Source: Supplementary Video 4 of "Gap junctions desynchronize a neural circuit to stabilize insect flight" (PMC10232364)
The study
The authors combine recordings, imaging, Drosophila genetics and modelling to ask how five motoneurons (MN1–5) that drive the wing depressor muscle (DLM, six fibres) are patterned during flight, and how their firing relates to wing power.

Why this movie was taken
It is part of measuring calcium kinetics in single muscle fibres. An adult Drosophila expresses the calcium sensor GCaMP8f in flight muscle (Act88F-GAL4; brighter when calcium rises). MN5, which innervates fibres 5 and 6, is stimulated electrically at 0.5, 1, 2, 5 and 10 Hz. Fluorescence (greyscale) is imaged through the dorsal cuticle with a 10x lens, acquired at 98 Hz and shown in real time. Posterior is up; the head, below, is out of focus. Opening labels: scutellum (purple), DLM fibre 6 (cyan), measured region (ROI, green circle). Top left, a green trace plots ΔF/F in the ROI in step with the video; the vertical line marked 0 is the present moment. A clock is printed at the bottom. No scale bar.

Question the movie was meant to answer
How does calcium in a single DLM fibre behave over time at different stimulation frequencies?

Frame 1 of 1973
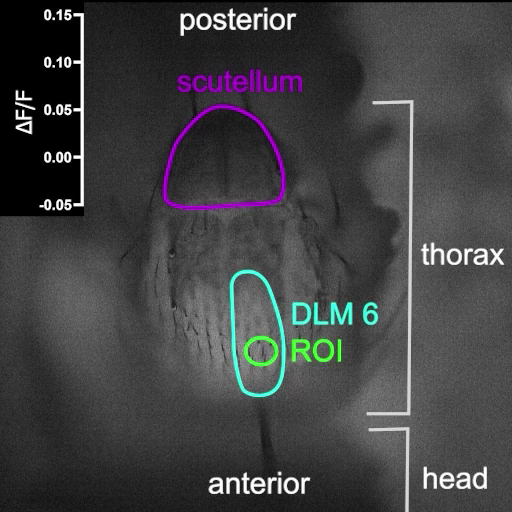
The dorsal longitudinal muscle (DLM), the wing depressor, fills the upper thorax with giant fibres running head to tail. When they shorten, they bow the thoracic box and drive the wings down indirectly. DLM is asynchronous muscle: in flight, wings beat at about 200 Hz while each motoneuron fires only a few times per second. Stretch activation times each contraction, and spikes mainly keep myoplasmic calcium high enough for the myofilaments to respond. Each MN5 spike should depolarise fibres 5 and 6 and admit or release calcium, which pumps then clear. The experiment replaces natural MN5 firing with stimulation at 0.5 to 10 Hz, asking whether calcium returns to baseline between spikes or accumulates. GCaMP8f is fast, but its signal still filters the true calcium time course.

Fibre 6, the most dorsal, lies just beneath the cuticle beside the midline, so its sensor can be read in the intact fly. Muscle under the notum in front of the scutellum glows dimly on both sides, consistent with basal GCaMP8f fluorescence plus some cuticle autofluorescence; bristles cast dark streaks. Fibre 6 shows no obvious surge over its surroundings, so it is probably at rest, but with no ΔF/F trace drawn yet, one frame cannot prove this.

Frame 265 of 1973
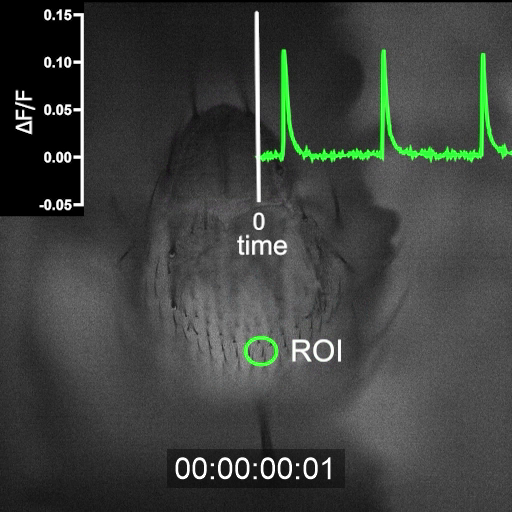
Fibre 6 is at rest as the recording begins. The labelled opening was one held image, so no muscle activity could show until now. At the present-moment line, with the clock just started, ΔF/F sits at zero and the muscle under the notum is no brighter than in that image, which settles the doubt left by the first note.

The trace to the right of that line is still to come in the video, but it previews the fibre's response. Three well-separated transients rise almost vertically to about 0.11, as expected if each MN5 spike triggers one brief calcium entry or release. Their near-equal height suggests reliable transmission and a similar calcium load each time. If this is the 0.5 Hz train, the spikes are 2 s apart, the signal halves within roughly 0.1 s and is near baseline in about half a second. Calcium pumps and buffers probably clear the load, with GCaMP8f's own unbinding adding to the decay. At this rate calcium barely accumulates; intervals of 100–200 ms, at 5–10 Hz, should let transients overlap.

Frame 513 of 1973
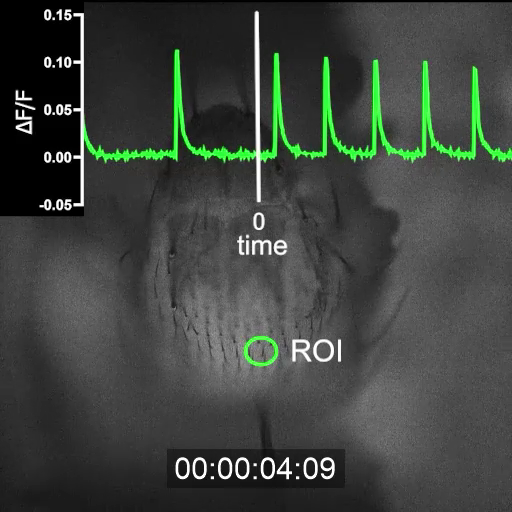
Fibre 6 has now responded to two isolated MN5 stimuli, clearing its calcium almost completely after each. The stimuli came about 0.5 and 2.5 s into the recording, and against the printed clock their 2 s spacing confirms 0.5 Hz. Soon after the first, GCaMP8f visibly brightened at the ROI and just anterior to it, so the ΔF/F transient has a matching source in the muscle. At 4.15 s the fibre is back at baseline, with the third response about 0.3 s ahead.

The preview then shows stimuli 1 s apart (1 Hz). Calcium still falls almost to zero between them, so one second is enough for clearance. Peaks shrink slightly, from about 0.11 to 0.095, with no lasting rise in baseline. That argues against accumulation or sensor saturation; probably each spike delivers a little less calcium, through synaptic depression or reduced entry or release, though bleaching or slight movement could contribute.

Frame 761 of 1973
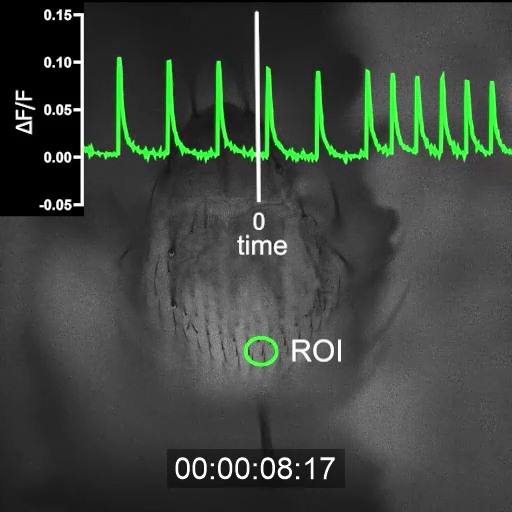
Fibre 6 has answered four more MN5 stimuli without a visible failure, the last three at 1 Hz. At 5.55 s, near a peak, GCaMP8f glows along the fibre's long axis, both headward and toward the scutellum from the ROI. By 6.22 s the muscle is dim again. This suggests that each spike loads much of the fibre rather than one spot, though light scattering in cuticle blurs the limits.

Peaks passing the line slip from about 0.11 to 0.10 while baseline holds near zero. That stable baseline weakens the earlier bleaching idea: unless the trace was corrected, uniform bleaching large enough to shrink peaks this much should pull baseline below zero. A smaller calcium load per spike remains more likely.

At 8.28 s the fibre is at rest. The preview shows spacing halving to 0.5 s (2 Hz), with peaks drifting to about 0.08 and troughs only slightly above baseline, so residual calcium is just beginning to carry over.

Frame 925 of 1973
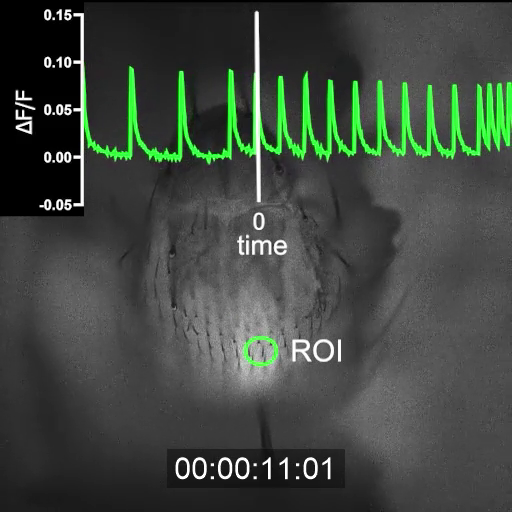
Fibre 6 has answered four more MN5 stimuli without failure, and its drive has just stepped from 1 to 2 Hz. The stimuli fall near 8.5, 9.5, 10.5 and 11.0 s, and the last comes only 0.5 s after its predecessor. GCaMP8f is bright again along the fibre at 11.02 s, right at a peak, so the fibre still loads much of its length with each spike.

After the first 0.5 s gap the signal had fallen to about 0.005, a small fraction of the 0.09 peak, so clearance still nearly keeps pace and accumulation is slight. Peaks kept slipping, from about 0.095 to 0.09. Troughs also dipped by a few thousandths around 8.5–10 s, but the fibre's resting glow largely recovered before the rate changed, and muscle across the midline dipped with it. Bleaching cannot recover, so a slight shift in position or illumination explains the dip better, and a smaller load per spike remains the likelier cause of the falling peaks.

The preview reaches 0.2 s spacing (5 Hz). There troughs lift to roughly 0.01–0.015 while peaks stay near 0.08, suggesting that each new spike begins on uncleared calcium.

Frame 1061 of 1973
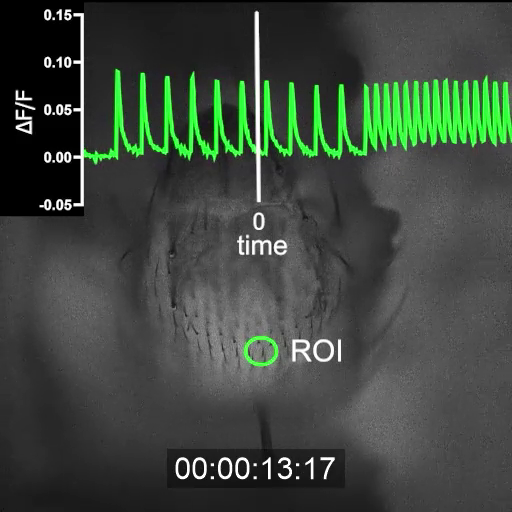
Fibre 6 is following the 2 Hz drive spike for spike and still clears almost all its calcium in each half-second gap. Four more transients crossed the line, at about 11.5, 12.0, 12.5 and 13.0 s. GCaMP8f brightens along the fibre around the ROI near the 12.5 s peak, and the muscle is dim again by 13.28 s.

Peaks eased from about 0.085–0.09 to 0.08, and troughs stayed near 0.003–0.005 without climbing. The carry-over I described at 2 Hz therefore does not build up: removal balances delivery, although slow bleaching could hide a tiny rise. Two spikes per second give repeated pulses rather than sustained calcium, so myofilaments would probably lose activation between them.

More of the 5 Hz preview is now visible. Troughs climb over the first spikes to about 0.015, then level off, while peaks recover slightly from 0.075 to 0.08. The rise per spike shrinks, so the recovery probably reflects summation on residual calcium (or calcium-bound sensor), not a larger load per spike.

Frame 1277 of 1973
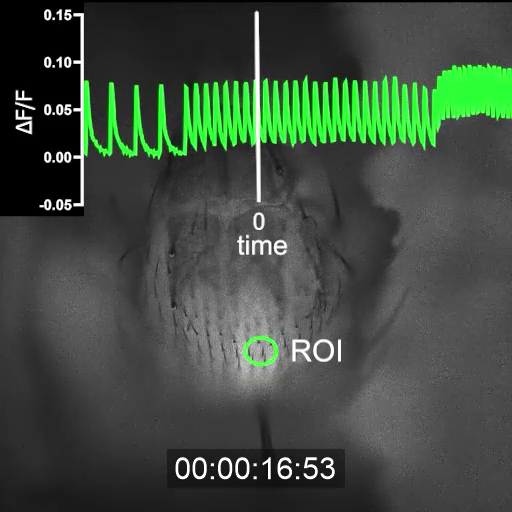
Fibre 6 now carries calcium over from one MN5 spike to the next. It cleared the last four 2 Hz transients almost fully, then the drive stepped to 5 Hz at about 15.5 s. Seven transients have passed without failure and an eighth is at the line. Troughs stop near 0.01–0.015, almost a fifth of the peaks, which hold at 0.075–0.08. GCaMP8f is bright along the fibre at 16.88 s because this moment falls on a peak; calcium is still strongly pulsed. The floor settles within a few spikes, so removal has caught up with delivery. Overlapping tails probably suffice, without slower clearance.

In other work, DLM motoneurons fire at roughly this rate in flight, so this raised floor may help keep myofilaments stretch-activatable.

The preview shows peaks and troughs sagging together late in the 5 Hz train, perhaps from smaller loads or slight movement. Then 10 Hz lifts troughs to about 0.045 and peaks to 0.095: a sustained plateau with smaller ripple.

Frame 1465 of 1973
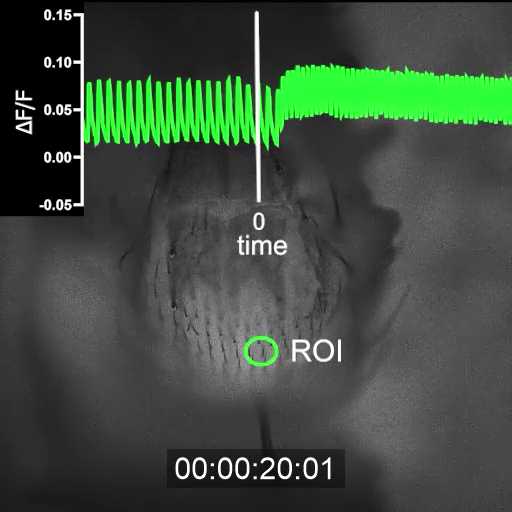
Fibre 6 holds a steady pulsed calcium level through most of the 5 Hz train, with delivery and removal balanced. About 16 more transients passed without a visible failure, peaking near 0.08 from troughs near 0.015. The floor did not climb over three seconds, so clearance can keep up with this rate. GCaMP8f brightens near peaks, as at 19.48 s, and the fibre is dim again by 20.02 s, so calcium still swings widely between spikes.

The late sag is just starting: recent peaks slipped from about 0.083 to 0.076. GCaMP8f weakens together at the ROI and at points headward and toward the scutellum from it, and the fibre does not visibly shift. That fits a smaller load per spike better than movement, though the sag is too brief to name a cause.

About 0.45 s ahead, 10 Hz should raise the floor to roughly 0.04–0.045 within a few spikes. The raised level then drifts rather than staying flat: peaks fall to about 0.083 and troughs to about 0.037. Both edges fall while the ripple stays near 0.05, which fits slightly smaller calcium loads, faster removal or a mix of the two.

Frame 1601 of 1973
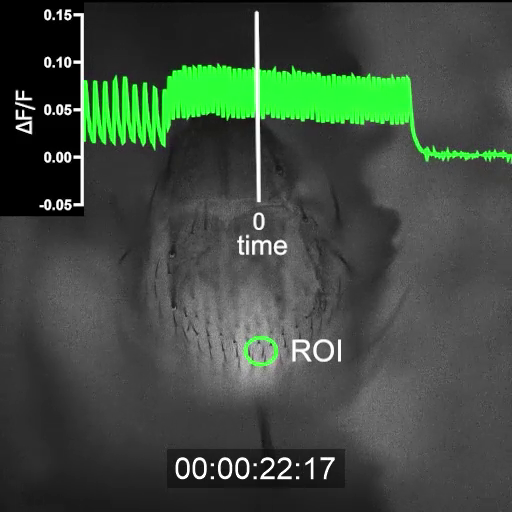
Fibre 6 has moved into summation: MN5 spikes now arrive faster than calcium can be cleared, so each new load lands on a large remainder. The drive stepped to 10 Hz at about 20.4 s, and within a few spikes troughs rose from about 0.015 to about 0.045 and peaks from 0.075 to 0.095. The floor is now nearly half the peak height, and GCaMP8f stays brighter along the fibre in the moments sampled after the step. Calcium still ripples by about 0.05, so removal again balances delivery at a higher mean. In other work, raising the firing rate of these muscles raises their calcium, and calcium rises with wing power (PMC5263198); this graded floor fits that link.

The last half-second begins the slow decline, with peaks near 0.09. The preview shows stimulation ending about 3 s ahead: the signal halves within about 0.1 s and settles close to zero in about 0.3 s. Clearance is therefore not exhausted. A return to zero also leaves little room for bleaching, unless the trace was corrected; smaller loads or faster removal fit the decline better.

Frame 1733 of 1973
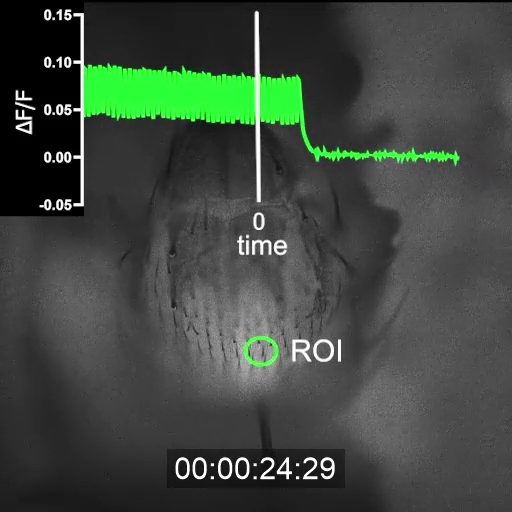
Fibre 6 holds its raised, rippling calcium level for another 2.2 s at 10 Hz, with removal almost matching what each MN5 spike delivers. About 22 more transients pass without a visible failure, and GCaMP8f stays bright along the fibre. Peaks ease from about 0.09 to 0.083 and troughs from 0.044 to 0.037, sliding gently until about 24.2 s and then levelling off. The fibre therefore seems to settle into a slightly lower balance rather than running down. Smaller loads probably explain this, as when synaptic transmission or calcium release depresses to a plateau, but the change in ripple is too small to exclude faster removal.

The remaining preview shows the drive ending about 0.85 s ahead. The signal then drops close to zero and stays within noise of it for about 3 s, leaving no lasting calcium elevation and, unless the trace was corrected, little room for bleaching. Its initial fall is about as fast as after single spikes, so clearance is not visibly slowed by the train.

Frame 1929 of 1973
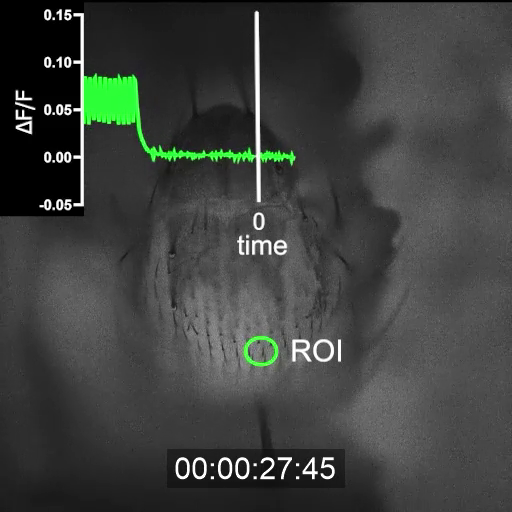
Fibre 6 loses its raised calcium within a fraction of a second once MN5 stimulation ends, so the plateau depended on continued spikes. After about eight more transients without a visible failure, the 10 Hz train stops near 25.3 s. GCaMP8f is bright near a peak at 25.02 s, but by 25.55 s, about 0.2 s after the last spike, the muscle is dim and ΔF/F is about 0.01. It stays near zero for the next 2.2 s, with no transients beyond noise.

The fibre's resting glow is now within about 1% of its level between the first spikes, when each spike raised the displayed signal by more than half. Bleaching is therefore unlikely to explain the earlier fall in peaks by about a third, unless the video was corrected or cuticle glow hides the loss.

About 50 spikes leave no obvious lasting load, and calcium mainly tracks MN5's recent rate over a few hundred milliseconds. That would let the fly adjust wing power quickly. Because single-fibre calcium still ripples between spikes at 5–10 Hz, out-of-step firing of MN1–5 would probably smooth the combined output of the six fibres.

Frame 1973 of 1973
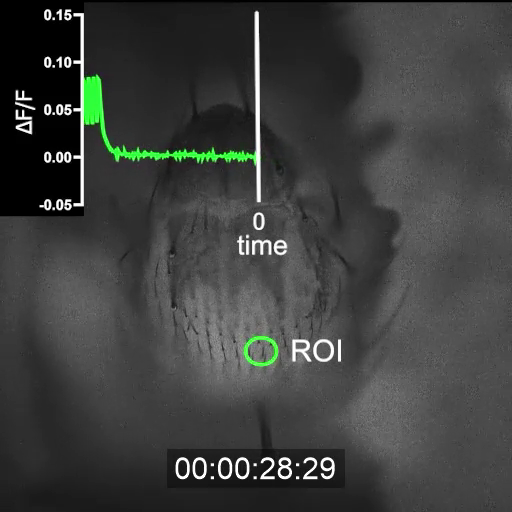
Fibre 6 stays at rest for the last 0.7 s of the recording. Its ΔF/F remains within noise of zero until the trace ends, about 3 s after the last MN5 spike, and the muscle under the notum stays dim. No late rebound or delayed calcium release appears. No spontaneous transients appear either, so MN5 is probably silent without the electrode, and the earlier pulses are best read as stimulus-driven.

Across the movie, calcium pulsed separately at 0.5–2 Hz, rode on a small floor at 5 Hz and formed a raised but still rippling level at 10 Hz. Overlap of one unchanged clearance process explains the floors: adding up copies of the early single-spike decay predicts troughs of about 20% of peak at 5 Hz and 43% at 10 Hz, close to those seen. Overlap alone would also have made the peaks grow far more, so each spike must add less signal as the series goes on, most simply through a smaller calcium load. GCaMP8f's own unbinding sets a limit here: true myoplasmic calcium may fall faster and ripple more than the trace shows.

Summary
DLM fibre 6 is asynchronous flight muscle: stretch times its contractions, while MN5 spikes supply the enabling calcium. Each stimulus produced a brief GCaMP8f transient that rose almost vertically, halved within about 0.1 s and largely cleared within half a second.

At 0.5 Hz (0.5 to about 4.5 s), calcium peaked near 0.11 and returned to baseline. It still nearly cleared between spikes at 1 Hz (to about 10.5 s) and 2 Hz (to about 15.5 s), as peaks slid to about 0.075–0.08. At 5 Hz (15.5–20.4 s), uncleared calcium formed a floor near 0.015. At 10 Hz (20.4–25.3 s), troughs rose to about 0.045 and peaks to 0.095, then eased to about 0.037 and 0.083. After the last spike, the fibre returned close to baseline within about 0.3 s and stayed quiet until 28.48 s. Removal therefore balanced delivery at every rate, at a mean level set by recent spiking.

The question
Calcium in fibre 6 pulses separately at 0.5–2 Hz, partly overlaps at 5 Hz and holds a raised, rippling level at 10 Hz. Each higher floor settles within a few spikes and disappears soon after stimulation stops.

The movie answers this clearly for one fibre in one fly. Frames 265 and 513 show 0.5 Hz, 761 and 1061 show 1 and 2 Hz, 1277 and 1465 show 5 Hz, 1601 and 1733 show 10 Hz, and 1929 and 1973 show recovery.

It answers only partly for true calcium. GCaMP8f filters the time course, ΔF/F is not a concentration, rates were given only in ascending order, and force was not measured.

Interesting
1. Each spike adds less signal as the series proceeds: about 0.11 at first, 0.065 at 5 Hz and 0.05 at 10 Hz. Summing copies of the early single-spike decay predicts troughs of 20% and 43% of peak at 5 and 10 Hz, close to those seen, so faster removal is unlikely. Smaller loads are probable (moderate confidence); sensor nonlinearity may contribute. Bleaching is unlikely, because resting brightness ends within about 1% of its early level. Test: descending or shuffled rates, muscle voltage recording and a lower-affinity sensor.

2. Peaks and troughs sag together late in the 5 Hz train, then rise at 10 Hz. The whole visible fibre weakens together with no measurable shift, so transient depression is likelier than movement (low confidence). Test: repeated trains with muscle voltage recording and a calcium-insensitive reference fluorophore.

3. The response stops sharply at the midline: opposite the fibre, the rise is only about a tenth to a sixth as large, so the contralateral fibre 6 is probably silent. It spreads further laterally, to about 40% of the fibre's rise just outside the outline. Fibre 5, which MN5 also innervates, may contribute there, though scattered light could too (low confidence). Test: measure fibre 5's calcium and voltage separately during MN5 stimulation.

